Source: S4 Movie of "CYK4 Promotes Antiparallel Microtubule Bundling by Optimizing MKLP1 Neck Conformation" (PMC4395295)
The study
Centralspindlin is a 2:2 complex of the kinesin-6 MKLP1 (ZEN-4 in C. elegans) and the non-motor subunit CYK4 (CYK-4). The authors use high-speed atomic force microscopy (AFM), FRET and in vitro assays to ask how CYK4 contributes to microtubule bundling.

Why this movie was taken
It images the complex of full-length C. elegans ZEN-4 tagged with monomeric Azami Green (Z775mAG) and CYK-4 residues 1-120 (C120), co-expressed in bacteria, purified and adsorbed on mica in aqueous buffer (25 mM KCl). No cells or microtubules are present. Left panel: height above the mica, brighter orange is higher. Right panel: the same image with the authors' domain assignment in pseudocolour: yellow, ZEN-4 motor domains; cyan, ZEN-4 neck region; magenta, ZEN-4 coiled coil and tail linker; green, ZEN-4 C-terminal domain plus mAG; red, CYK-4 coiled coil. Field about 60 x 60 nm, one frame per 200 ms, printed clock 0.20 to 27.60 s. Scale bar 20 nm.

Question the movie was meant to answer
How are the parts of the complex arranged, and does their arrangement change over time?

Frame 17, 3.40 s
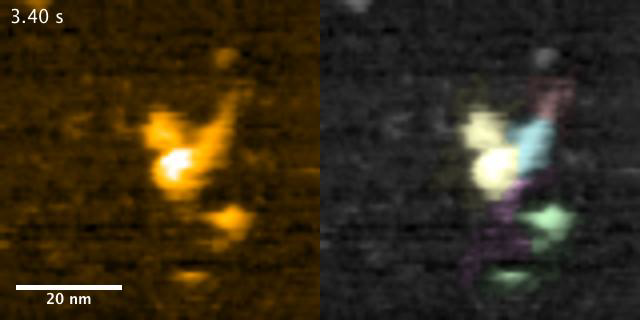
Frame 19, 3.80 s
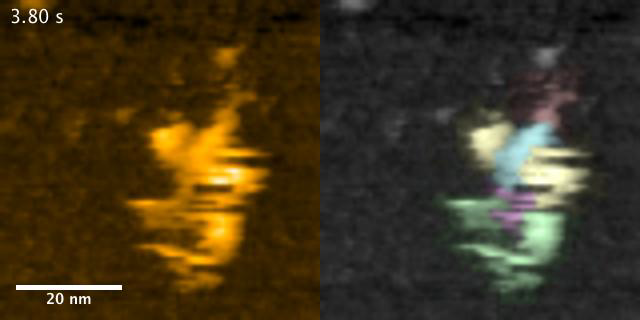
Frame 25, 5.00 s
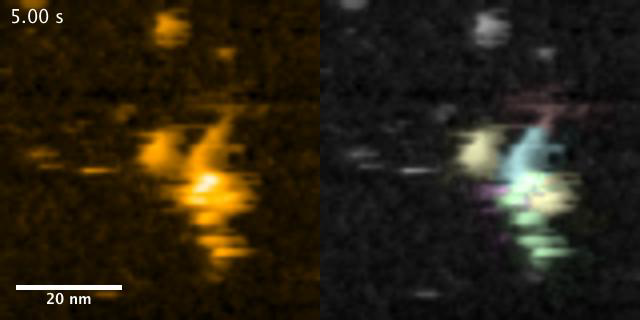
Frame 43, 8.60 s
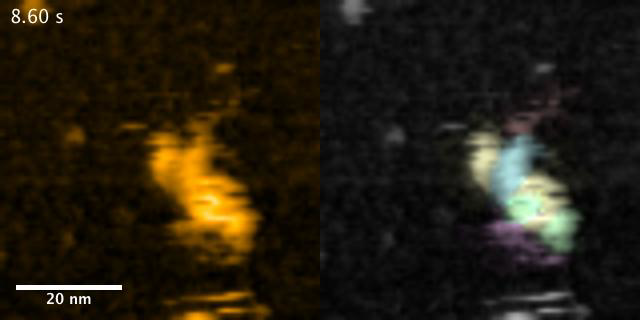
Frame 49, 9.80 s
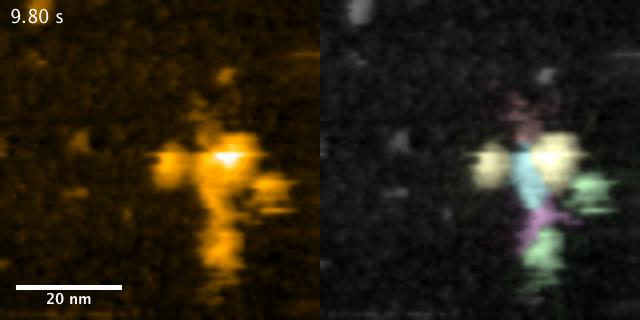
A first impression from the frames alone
The mobile motor always takes the same tailward slot when both motors share a side. In every same-side frame on the sheets (3.40, 11.60, 11.80, 13.40, 14.20, 14.80, 15.40, 15.80, 16.60, 18.20, 18.80, 20.40, 20.60 s) the mobile motor lies tailward of its partner and close to the neck axis. It is never on the CYK-4 side of its partner. The one partly caught crossing (13.40 s) also has its streak just past the tail-facing end. Free swinging on a tether should sometimes give the reverse order or a crossing past the CYK-4 end. Inference: the CYK-4 coiled coil may act as a barrier, so the motor can cross at only one end and has one acceptor position. That would be a structural role for CYK-4 beyond stiffening the neck. The compact motor sitting at the CYK-4-proximal position could also simply leave no room there.

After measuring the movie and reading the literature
Loose motor parks tail-side of its partner
In one filmed centralspindlin molecule, whenever both motor heads sat on the same side of the neck (35 frames, 8 visits), the looser head lay nearer the tail; its usual resting level plus the space its partner fills is enough to give this, and a barrier made by CYK-4 is neither needed nor ruled out.

The test that would decide the cause, motor order and crossing end without CYK-4, could not be run: those molecules have no mark for the head end. What follows is one molecule, with weak support from a second.

Centralspindlin's two kinesin heads usually flank a rod of CYK-4 coiled coil, neck mass and ZEN-4 coiled coil. Here one head stays to the left while the other moves on the right and sometimes joins it. The heads share the left side in 35 of 138 frames, in eight visits. In all 35, by eye, the second head lies nearer the tail; a two-cluster fit agrees in 33, and both failures contain a streak on the other side. The offset in the other frames is 4.6-7.7 nm. That the tailward head is the mobile one is inferred from brightness and a nearly still outer head, although that head does shift by 1-2 nm.

A barrier is not needed. On its own side the mobile head already favours the tailward level (median 6.3 nm; 5.7 nm after crossing). Mirroring its positions and removing those that overlap the partner leaves only tailward placements for 6-7 nm exclusion (58-65 of 58-65), 70 of 71 at 5.5 nm, and 78 of 80 at 4.5 nm. This shows sufficiency only: CYK-4 might itself set that level.

The evidence on the barrier is mixed. The mobile head reached the CYK-4-proximal level in 11 frames and was headward of its partner in 15 of 100 opposite-side frames. But none of those 11 falls in frames 52-125, when seven of the eight visits happened, and reaching a level is not passing the end. Which end it crosses cannot be read at 200 ms per frame.

S5, another CYK-4 complex, gives the same order in 31 of 36 fitted same-side frames; the five exceptions are ambiguous or opposite-side by eye. The order holds in three orientations with enough frames, but opposite-side placement in S5 varies with orientation (0.37-0.90), so a scan influence is not fully excluded. S10 gave no usable same-side frame.

The head pair sits tailward of the neck with CYK-4 and headward without it, and reverses in the one molecule that lost CYK-4 (+2.7 to -3.1 nm). The ranges overlap, the reference is painted, and the schematics in Fig 2 already draw it.

The paper reports occasional same-side heads and prints one frame of this molecule; the passages read do not mention order. S3 Fig and S7 Movie were not seen. The detail is real, small and probably ordinary crowding.

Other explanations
1. CYK-4 as a barrier to headward crossing (about 15% as a needed extra cause; not excluded). For: 0 of 35 same-side frames in S4 is reversed; CYK-4 protrudes from that end; and the mobile motor never reached axial below 1.5 nm between frames 52 and 125, when 7 of the 8 visits occurred (list). Against: at other times it did reach that level on its own side (11 frames: 19, 23, 40, 47, 49, 51, 126, 129, 135-137), and it was headward of its partner in 15 of 100 opposite-side frames. Reaching the level is not crossing past the end, so this weakens the rival without refuting it.

2. Scan-direction bias (about 5%). For: S4 hardly rotates relative to the scan; in S5 the opposite-side tailward fraction depends on orientation (0.37, 0.42, 0.90, 0.85 in four quadrants), so orientation or tip does influence placement, or the molecule changed with time. Against: S5 same-side order is tailward in 13/15, 0/1, 10/10 and 8/10 for the same quadrants.

3. Identity swap, the newcomer entering headward and pushing its partner tailward (about 5%). Against: brightness and near-stationary outer head. For: identical heads, 200 ms frames, and the 1-2 nm partner shift.

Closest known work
PMC4395295 (source, opened) is the nearest: same molecule, same-side states stated and one printed (Fig 2D), CYK-4 restricting the heads. Left as new: the consistent axial order in the 35 same-side frames and the excluded-volume account of it.
PMC7876049 (opened, passages): same group; bead motility, citing the restricted configuration; no AFM or motor order in the passages read.
PMC4838857 (search abstract only): Drosophila Tum/RacGAP activates Pav; functional.
PMC10508983 (search abstract only): KIF20A motor structure.
Four searches gave no centralspindlin structure that would settle the slots. A fifth, for the ZEN-4/CYK-4 EPR study cited by the source as ref 24, was not run because calls ran out; that paper was not read.

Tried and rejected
An early scale-bar reading included label text, so 'nm' values in a check are wrong; later calls use 60 nm per 320 px. Counting yellow area left and right of the neck finds the same-side runs but undercounts 100-105; the final list is by eye with the fit as a check. The fit also called frames 33 and 107 same-side; by eye 33 is opposite-side, and in 107 the right half is blurred and left unpainted, so both were dropped.

S5 apparent reversals (106, 132, 286, 290, 293) were viewed: 106 is opposite-side; in the neighbours of 286, 290 and 293 the painted neck lies between the motors; in 132 the heads lie side by side. None is a clear counterexample, but the 31 supporting S5 frames were not screened equally one by one, and the neck is often hidden, so S5 is weak in both directions. S11 is too small and uncoloured. S2 and S3 have no head-end mark.

